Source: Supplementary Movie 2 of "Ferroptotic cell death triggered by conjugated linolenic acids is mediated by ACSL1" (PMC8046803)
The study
The authors treat cultured human triple-negative breast cancer cells with the plant fatty acid α-eleostearic acid (αESA) or with other compounds, and compare cell viability, lipid composition and lipid oxidation.

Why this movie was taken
It is a reference for comparing cell appearance under different treatments. BT-549 cells received 0.5 µM ML162 at time 0. ML162 is a small-molecule inhibitor of GPX4, an enzyme that reduces lipid hydroperoxides. Companion movies show αESA (25 µM) and staurosporine (0.5 µM). This is a single-panel, grey-scale phase contrast view with no fluorescent marker. Cells were plated 24 h before treatment, overlaid with mineral oil and kept at 37 °C; a 10x objective was used and one image was taken every 10 min for 24 h. The printed clock gives hours:minutes, from 00:00 to 24:00. The file appears to be a small cropped region; no scale bar is given.

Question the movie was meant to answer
How do the shape and behaviour of individual cells change, if at all, during 24 h in ML162, when and how abruptly, and how does this compare with the other treatments?

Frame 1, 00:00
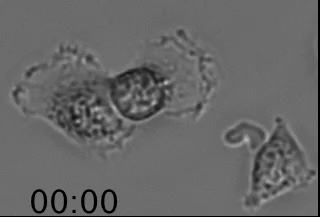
These BT-549 breast cancer cells have just received ML162 and still look like living, adherent, migratory cells, giving us the baseline for what follows. BT-549 is a mesenchymal-like line: actin polymerization pushes thin lamellae over the dish, adhesions anchor them, and myosin pulls the body along. Two neighbouring cells show this machinery. One is flat, with granular organelles packed around its centre and a ruffled margin; the other keeps a thick, rounded body but extends a broad, thin fan edged with dark ruffles. The third cell is compact and stretched between three anchored corners. A curled body beside it could be a process of that cell or a detached fragment; one frame cannot tell.

The experiment probes how membranes survive oxidation. Polyunsaturated phospholipids are peroxidized in iron-promoted chain reactions, and GPX4 normally uses glutathione to reduce the resulting hydroperoxides to harmless alcohols. In other cells, blocking GPX4 can let this damage spread until the plasma membrane fails, a death called ferroptosis. Phase contrast reports only thickness and refractive index, so lipid peroxidation itself is invisible here. The tightly rounded body may reflect incomplete spreading or mitosis rather than injury, since the drug has had essentially no time to act.

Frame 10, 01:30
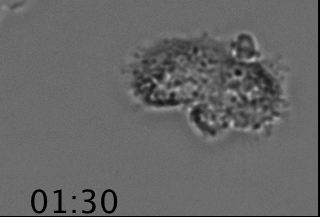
The cells remain contractile and motile, with no clear membrane failure. By the next image, at 00:10, the third cell has pulled in its anchored corners and rounded up. Its blebs then change position between images, which needs active actomyosin: cortical contraction pushes the membrane out wherever it detaches, and a rebuilt cortex draws it back. ML162 need not be the trigger, because rounding within ten minutes also occurs at the start of the companion αESA movie, where an angular cell is replaced by a compact round one by 00:10. Handling or spontaneous blebbing migration could do the same, and blebbing alone does not mean apoptosis or ferroptosis.

The paired cells spread together behind a broad lamella and advance toward the third cell, meeting it by 01:00. A pale, rounded sheet extends there at 01:20 and is gone ten minutes later, so it was probably a transient lamella or large bleb rather than terminal swelling. By 01:30 the whole cluster has pulled in its lamellae, leaving short spikes, probably retraction fibres, and individual boundaries are unclear.

The rounded body seen at 00:00 flattened within 20 min, so it was not dying; a rounded cell in the αESA movie flattens over the same half hour. Both may be respreading after division or after handling.

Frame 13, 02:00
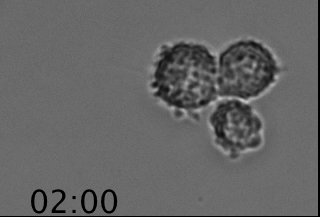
The paired cells now stop crawling and round up, joining the third cell, which had contracted and blebbed since the first minutes. By 01:40 a clear boundary divides the cluster as its margins withdraw, leaving beads and short spikes. The left cell is nearly spherical by 01:50, while its neighbour side still has a blebbing tail. By 02:00 that side has resolved into two bodies: a smooth, round cell and a smaller, blebbed one, probably the third cell re-emerging from overlap rather than a new daughter.

Adhesions have probably released while cortical tension pulls each cell toward a sphere; faint retraction fibres still mark former attachments. The blebs suggest local detachment of membrane from cortex. The two spread cells round within about 20 min of each other, which favours a shared stress over mitosis. GPX4 inhibition is one candidate, but contact with the blebbing neighbour just beforehand is another. In breast cancer cells given another GPX4 inhibitor, ferrostatin-sensitive rounding comes before membrane breakdown (PMC8167089), but these bodies remain dense and granular, without obvious ballooning or emptying. Death is not yet shown.

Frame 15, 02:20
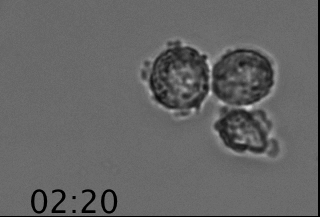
The three cells complete their detachment but remain alive by appearance, and their surfaces now behave differently. The upper right cell is still teardrop-shaped at 02:10, held at a corner opposite its neighbours; by 02:20 that corner and its fibre are gone and it is smooth and nearly spherical. Its last adhesion there has probably let go, leaving cortical tension to set the shape. The left cell rounds up too, but keeps small blebs that regroup around its edge.

The smallest cell is the most active: it is compact with few blebs at 02:10, then angular, with pale lobes bulging from one flank by 02:20. Such turnover suggests a contracting cortex that still has ATP, although blebs usually last about a minute or two in other cells, so ten-minute sampling misses individual cycles. The pale lobes probably contain organelle-poor cytosol. Early osmotic swelling is possible, but all three bodies stay dense and granular, so membrane rupture is not yet evident.

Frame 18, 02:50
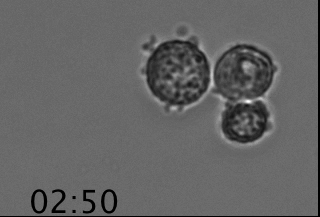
The three cells stay rounded and intact, and their cortices keep remodelling. The smallest cell is still angular at 02:30, with a row of blebs at the end facing away from its neighbours. By 02:40 that row is gone and blebs sit on other flanks; by 02:50 the cell is compact and nearly round. Its pale lobes were therefore reversible, which weakens the earlier suggestion of osmotic swelling and favours actomyosin-driven blebbing, a process that needs ATP and a largely sealed membrane.

The left cell also shifts its blebs around its edge, while its granules become more evenly spread, perhaps because the cell has turned or changed focus. The upper right cell develops a pale pocket bordered by curved contours, clearer at 02:50 than at 02:40. This may be a vacuole, a displaced nucleus or membrane lifting from the cortex; its outline has not clearly enlarged. Nothing has visibly ruptured, so if GPX4 inhibition is damaging membranes, they still hold.

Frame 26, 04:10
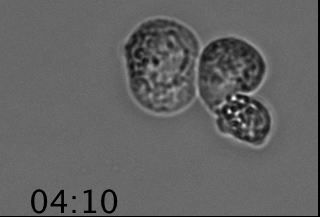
The three cells leave the tight, rounded state, the left one first. Its blebs are mostly lost by 03:20, and its smooth outline keeps growing, about a sixth wider by 03:40 than at 02:50 and about a fifth wider by 04:00. Its body also turns paler and its granules spread apart. If it stayed spherical, its volume rose by roughly half by 03:40 and by about 70% by 04:00, as expected if damaged membranes leak ions and water follows. A flattening, respreading cell would also look wider and paler, and its lopsided, elongated shape at 04:10, with organelles gathered around a pale centre, keeps that option open.

The upper right cell changes later, about a tenth wider by 04:00 than at 02:50 and bending around its small neighbour at 04:10. Its pale pocket is gone by 03:00, so it was not a growing vacuole. The smallest cell keeps remodelling blebs until 03:40, then smooths and elongates with a lobe on one flank, so its cortex is probably still active. All three keep closed outlines and granular contents; rupture is not shown.

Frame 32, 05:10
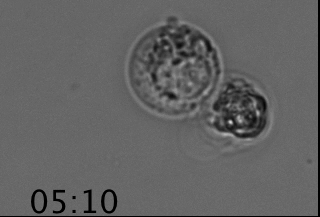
The upper right cell now takes in water and its membrane probably gives way, the first likely death here. It has been widening since about 04:00; from 04:40 it rounds out and pales, and by 05:00 its granules have sunk inward behind a clear, low-contrast rim, as expected when the cytoplasm dilutes. It is then about 30% wider than at 02:50, roughly twice the volume if spherical. Ten minutes later the dense body is gone, and faint curved outlines remain with crumpled material around the small cell. After this swelling over about an hour, the membrane probably became leaky enough within ten minutes or so to spill soluble contents, while part of the envelope persists. In other cells, GPX4 inhibitors including ML162 likewise cause swelling first and loss of membrane integrity after it (PMC10987646). Lifting out of focus could add to the faintness.

The left cell becomes a broad sphere with a clear rim around its organelles, which favours swelling over the respreading considered earlier. Its small peripheral bleb and granule cluster shift together, so it has probably rotated; its outline stays closed.

The small cell stays dense but not still: at 04:20–04:30 it stretches into a two-lobed shape against its swelling neighbour, then rounds up again by 04:40, which needs a working cortex. By 05:10 it overlaps the remains, so its own fate is unclear. Swelling then abrupt loss fits ferroptosis, but lipid peroxidation is not shown.

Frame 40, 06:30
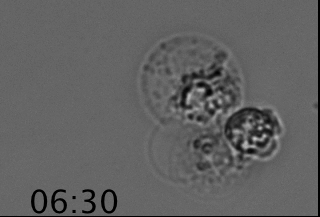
The left cell now probably dies as its neighbour did, its membrane failing after more than two hours of swelling. At 05:20 its granules are already crowded toward one pole; a clear crescent opens opposite them by 05:30, and by 05:40 the rim has paled strongly. This is not just defocus, because at 05:50 a crisp round body, probably the nucleus, sits in the organelle mass beside nearly empty cytoplasm. The paling is therefore graded, building over some 30–50 min with its steepest step near 05:40. The probable nucleus then loses its full outline and looks smaller by 06:20, perhaps by collapsing or turning. The outline widens only slightly, so soluble protein has probably leaked out through a permeable membrane while the envelope stayed round.

The upper right cell persists as a pale sac around a few remnants, clearer from 06:00, so it probably leaked rather than burst apart.

The small cell separates from these remains, still dense, and its blebs and finger-like projections keep changing, so it probably still has a working cortex. Two of the three cells have thus died, about half an hour apart; a ferroptotic mechanism fits but remains untested here.

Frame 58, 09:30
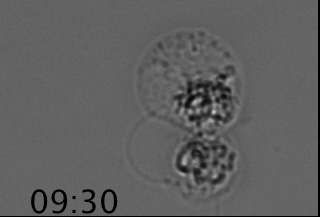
The small cell does not share its neighbours' fate in this interval: it respreads and crawls away. Its blebs are largely gone by 07:00 as one end tapers; by 07:30 it is broad and spiky, and by 08:00 only its granular edge remains in view, trailing a thin fibre toward the dead cells. Such rapid polarised movement probably needs renewed adhesion, actomyosin and ATP, so a functioning cell has left, although its later fate is unknown. Its survival may reflect better antioxidant reserves or lower peroxidation, which this movie cannot distinguish.

The two swollen cells stay inert. The upper right cell's organelle mass looks more compact once the small cell departs, perhaps because the mass was tugged or came into focus. Its mass and empty sac then drift together, so the sac is being displaced rather than growing. The left cell's envelope stays round about its clumped organelles. Neither corpse breaks into apoptotic-like bodies, fitting lytic death, but not proving ferroptosis.

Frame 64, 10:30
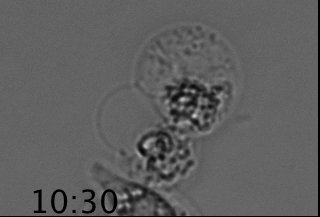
A living, motile cell now crawls up against the two corpses. It appears beneath them at 10:10, and by 10:30 shows a dense, granular body behind a sharp margin, with a tapered protrusion reaching past the dead cell. Advancing this far in 20 min probably takes active actin protrusion and adhesion, so at least one cell remains functional after ten hours in ML162. It may be the small cell returning: the thin fibre from the corpse swings toward where this cell enters, as a tether would. A different neighbour is equally possible, since the cell was out of view.

The corpse with the empty sac was already swinging around its contact with the other before the newcomer appeared, then shifts further as it arrives. Tension along the fibre, then pushing, could explain this; the sac does not enlarge. In the rounder corpse, scattered granules rearrange inside a steady envelope while the main organelle clump holds together, probably Brownian motion in watery, dead cytoplasm rather than transport.

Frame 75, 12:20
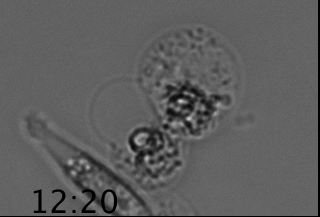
The newcomer keeps crawling past the corpses, so this cell still has a working motility system after more than twelve hours in ML162. Its narrow front advances slowly until about 11:20, then faster, and by 12:20 reaches well beyond the dead pair. The body follows as a long spindle, with refractile granules, possibly lipid droplets or vesicles, behind a clear, tapered protrusion. The front ends in a small, changing, ruffled tip, where actin assembly and new adhesions probably pull the cell forward. It shows no swelling, rounding or paling, although healthy shape does not exclude lipid peroxidation.

A faint, rounded envelope is visible beside its trailing flank, clearest at 11:20–11:40 and containing some granules by 11:40. This could be a lamella of the same cell or another swollen cell, so I would not count it as a death.

The corpses remain inert: the sac does not grow, and loose granules still shuffle inside an unchanged envelope. Their small shared shifts suggest passive displacement, and hours after lysis they still have not fragmented.

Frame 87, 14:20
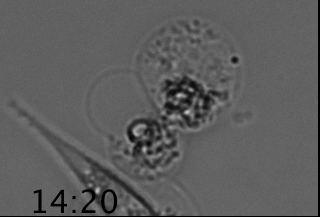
The motile cell stops advancing and pulls its body back, so it still remodels its shape and adhesions more than fourteen hours into ML162. Its ruffled tip narrows by 12:40 as it creeps forward, and by 13:40 the tip has reached the edge of view. The granules in its body have stalled by then, and by 14:00 both tip and body have moved back. At 14:20 the body is farther back still, yet the tip has re-extended in its original direction, leaving a long, thin, beaded process. Protrusion and body movement have thus come apart: actin probably still pushes and anchors the front, while myosin or lost rear adhesion lets the body recoil. This looks more like a stalled advance than a change of front, although a reversal could follow. Drug stress could also cause retraction, but the cell is neither swelling nor paling in a lasting way.

The faint envelope behind its flank is now a clear, smooth arc enclosing pale space and a few dark granules. It resembles the corpses' empty sac, so another swollen or dead cell now seems likelier than a lamella.

The two corpses keep their size and clumped organelles, shifting slightly together, probably passively.

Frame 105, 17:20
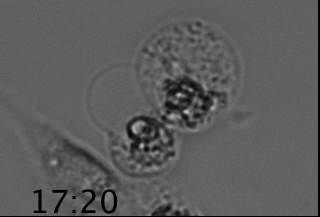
The motile cell resumes its advance, so the earlier pullback was a pause. Its body is still pulled back at 14:50, but by 15:20 a broader, ruffled front has formed and the granules move forward behind it. From about 16:10 the narrow spindle widens, and by 16:40 it is a broad, paler body that still tapers ahead. The corpses look equally sharp over that half hour, so the cell has probably spread and thinned; focus may add to its softness by 17:20. Early water uptake could also pale it, but it has not rounded.

The cell also seems to move its dead neighbour. The smaller corpse swings back as the cell retracts, then forward past its earlier place between 15:00 and 16:20 as the cell advances, while the larger corpse moves much less. Contact or a shared tether would couple them in this way.

Beside the cell's rear, the faint envelope now reveals a dark organelle clump amid scattered granules, like the two corpses. This is probably a third dead cell, pushed or dragged into view; its death was not seen.

The corpses keep their size. In the larger one, a dark granule vanishes and reappears at different places, probably diffusing through watery cytoplasm, although a particle floating outside is possible.

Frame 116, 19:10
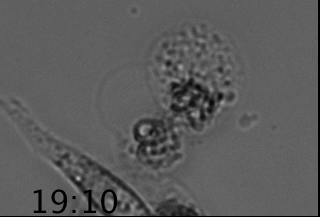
The living cell returns from its broad form to a polarised spindle and keeps a front past nineteen hours in ML162, with no sign that it is following its neighbours into swelling. By 19:10 its body is a firm-edged, granular spindle, and its tip still carries a small ruffle, so actin and adhesions are probably still active there. Net advance is small. Its contrast swings on the way, crisp at 17:40, pale at 18:00 and crisp again at 18:20, in step with focus: it is crispest when the taller corpses' envelopes fade. Lasting water uptake would not reverse so quickly and repeatedly, so the paler phases reflect focus on top of the earlier spreading. From about 18:10 a small ring-like body sits near its flank, perhaps a vacuole or an engulfed particle.

The two corpses' envelopes likewise fade and return with focus, so their faintness at 19:10 is not membrane dissolution. Their organelle clumps keep the same arrangement, consistent with remains held together but no longer worked on by motors. More of the third dead cell's dark clump comes into view, probably displaced passively, perhaps by the living cell beside it. Cells sharing one dish and dose thus still differ sharply in outcome.

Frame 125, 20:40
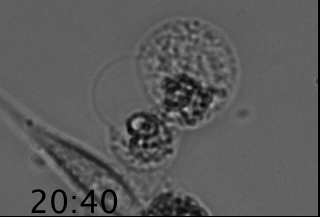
The living cell still maintains a stretched, polarised shape beyond twenty hours in ML162, with no swelling. Its ruffled tip leaves view by 19:20, and by 20:40 a smooth, slender process runs from the spindle body past the edge. The front may have advanced while rear adhesions hold the body back, since the body shows little net movement; with the tip hidden, active protrusion cannot be confirmed. A small knob stands out on its flank from 19:20, close to where the ring-like body lay, and is still there at 20:40, by then more beside the cell than on it. That is far too long for a bleb, so it is probably an expelled vesicle or attached debris. The body's smoother texture is partly focus, because the corpses' envelopes sharpen too.

The two corpses keep their envelopes and organelle arrangement, so neither is fragmenting some fourteen hours or more after apparent lysis. They and the third dead cell's clump shift together at 20:00, back at 20:10 and again by 20:40. This is mostly field movement, so only motion of one body relative to another can be read as pushing or tugging.

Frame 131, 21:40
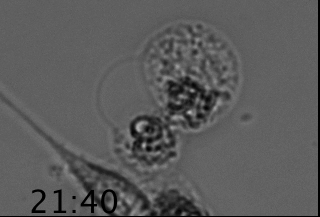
The living cell draws its body back from the side it had been advancing toward, so it is still changing shape nearly 22 hours into ML162. Between 20:40 and about 21:30, its tapered shoulder retreats well beyond the small shift shared by the corpses, and the part in between narrows into a long, nearly straight process. The tip probably remains anchored out of view while myosin contraction pulls the body rearward, much as in the earlier pullback. That weakens my last suggestion that the process lengthened mainly because its front advanced. The cell could resume its advance, reverse direction or be losing adhesion under stress, but it shows no rounding, swelling or paling.

The third dead cell's dark clump also shifts slightly beside the retreating body, perhaps pushed by it, and part of a faint envelope is visible around it. The other two corpses keep their envelopes and organelle arrangement, with no further breakdown visible.

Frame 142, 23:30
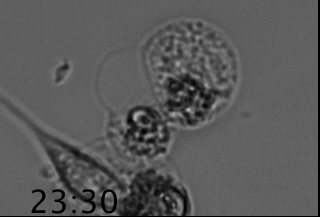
The living cell resumes its advance after the pullback, so it still remodels its adhesions and cortex after more than 23 hours in ML162. It changes little until 22:20, then small spikes appear on its shoulder by 22:40. At 22:50 and 23:10 its body and process turn pale and soft-edged while the corpses stay sharp, so a whole-field focus change is unlikely. It probably spreads thin for a while, although lifting out of focus by itself could look similar. By 23:30 it is again a crisp spindle, its shoulder well ahead of its earlier position and its process thicker. This reversal argues against terminal swelling, as does the lack of rounding or emptying.

The third dead cell moves further into view by 23:30, more than the other two corpses, showing a dense organelle mass and a refractile rounded structure, perhaps its nucleus or a vacuole. The living cell may be pushing it, though fluid movement is possible. The first two corpses tilt and shift slightly but still do not fragment.

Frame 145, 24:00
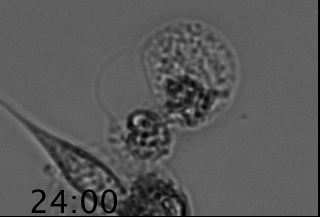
The living cell ends the movie still polarised and intact, so 24 hours of ML162 have not killed every cell here. Its body stays a firm-edged spindle and its rear narrows to a distinct point beside the third corpse by 23:50. The leading process thins where it leaves view, probably stretched between a hidden front and a body pulled by myosin. The cell advances little, if at all, beyond the small shift shared with the corpses.

The three corpses keep their clumped organelles and do not fragment. Particles on the larger corpse's rim at 23:40 and 23:50 are gone by 24:00; they are probably drifting debris rather than new blebs.

Overall, two cells rounded and swelled, one for about an hour and the other for more than two. One then lost contrast within about 20 min around 05:00, the other more gradually until about 05:50, and both left swollen envelopes. Only the left of these two blebbed strongly once rounded. This lytic course fits ferroptosis, but proving it would need a lipid-oxidation readout and rescue by a radical-trapping antioxidant. The survivor may have stronger antioxidant defences, which phase contrast cannot test.

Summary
GPX4 normally reduces lipid hydroperoxides in membranes; when it is blocked, peroxidation can spread until membranes leak. Three BT-549 cells entered ML162 adherent (00:00). The smallest rounded and blebbed by 00:10; the other two spread, met it by 01:00, then rounded between 01:40 and 02:20. Shifting, reversible blebs showed that cortices still contracted. The left cell swelled steadily from about 02:50, the upper right cell from about 04:00. The upper right cell lost its dense contents by 05:10; the left cell faded from about 05:00 and was nearly empty by 05:50. Both became watery envelopes around clumped organelles, probably because ions and water entered before the membrane became permeable enough to release protein. The small cell instead respread and crawled out of view by about 08:00. A motile cell, perhaps the same one, arrived at 10:10 and stayed polarised until 24:00, advancing and retracting. A third corpse of unseen origin emerged beside it; that corpse, rather than the motile cell, could be the small cell.

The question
Two cells stayed dense after rounding until about 02:50, widened by about a third over one to two and a half hours (volume at least doubling), then emptied between 05:00 and 05:50. Their envelopes and organelle clumps persisted to 24:00 without fragmenting. The response was uneven: one cell recovered its shape and a spindle cell was intact at 24:00.

In the αESA movie, two cells stay spread until about 19:00, round by 19:30–19:40 and become similar pale envelopes with clumped organelles by 20:30. The end state resembles ML162, but comes some 15 h later. In the staurosporine movie, cells withdraw over 1–5 h, leaving branched, beaded remnants, stay dense and round for hours, and end as ragged granular bodies by about 15:00. One balloons from about 08:00 to 12:30 and collapses by 13:00, so swelling alone does not identify ferroptosis; the lasting envelope distinguishes the other two treatments here. Few cells, no vehicle control and no oxidation or rescue readout prevent assigning the mechanism.

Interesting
1. Rounding and blebbing were reversible: the small cell, rounded since 00:10, respread after nearly seven hours. Cells may pass through a stressed state before commitment, but early rounding in the αESA movie means this cell's rounding need not be due to ML162. The recovery is clear, its cause is not. Washing out ML162 or adding ferrostatin-1 at successive stages, with a lipid-peroxidation sensor and a membrane-impermeant dye, would locate the point of no return.

2. Two touching cells lysed within about 40 min, and two linked αESA cells also died almost together. In other human cells ferroptosis can spread as a wave at about 5.5 µm per min (PMC11639682), which should cross a neighbouring cell in minutes; the longer lag and the third cell's escape fit shared timing or chance equally. Confidence is low. Comparing death intervals in many isolated and touching cells, with and without radical-trapping antioxidants or iron chelators, would test spread.

3. Corpse envelopes lasted some 18 h. In macrophages the protein NINJ1 tears open swollen ferroptotic membranes, and cells lacking it keep a ballooned shape (PMC10987646). BT-549 envelopes may therefore be leaky but incompletely torn, perhaps because NINJ1 activity is low. Persistence is well supported, this explanation is a guess. Raising or removing NINJ1, with dextrans of graded size, would show what holds the envelope and how leaky it is.

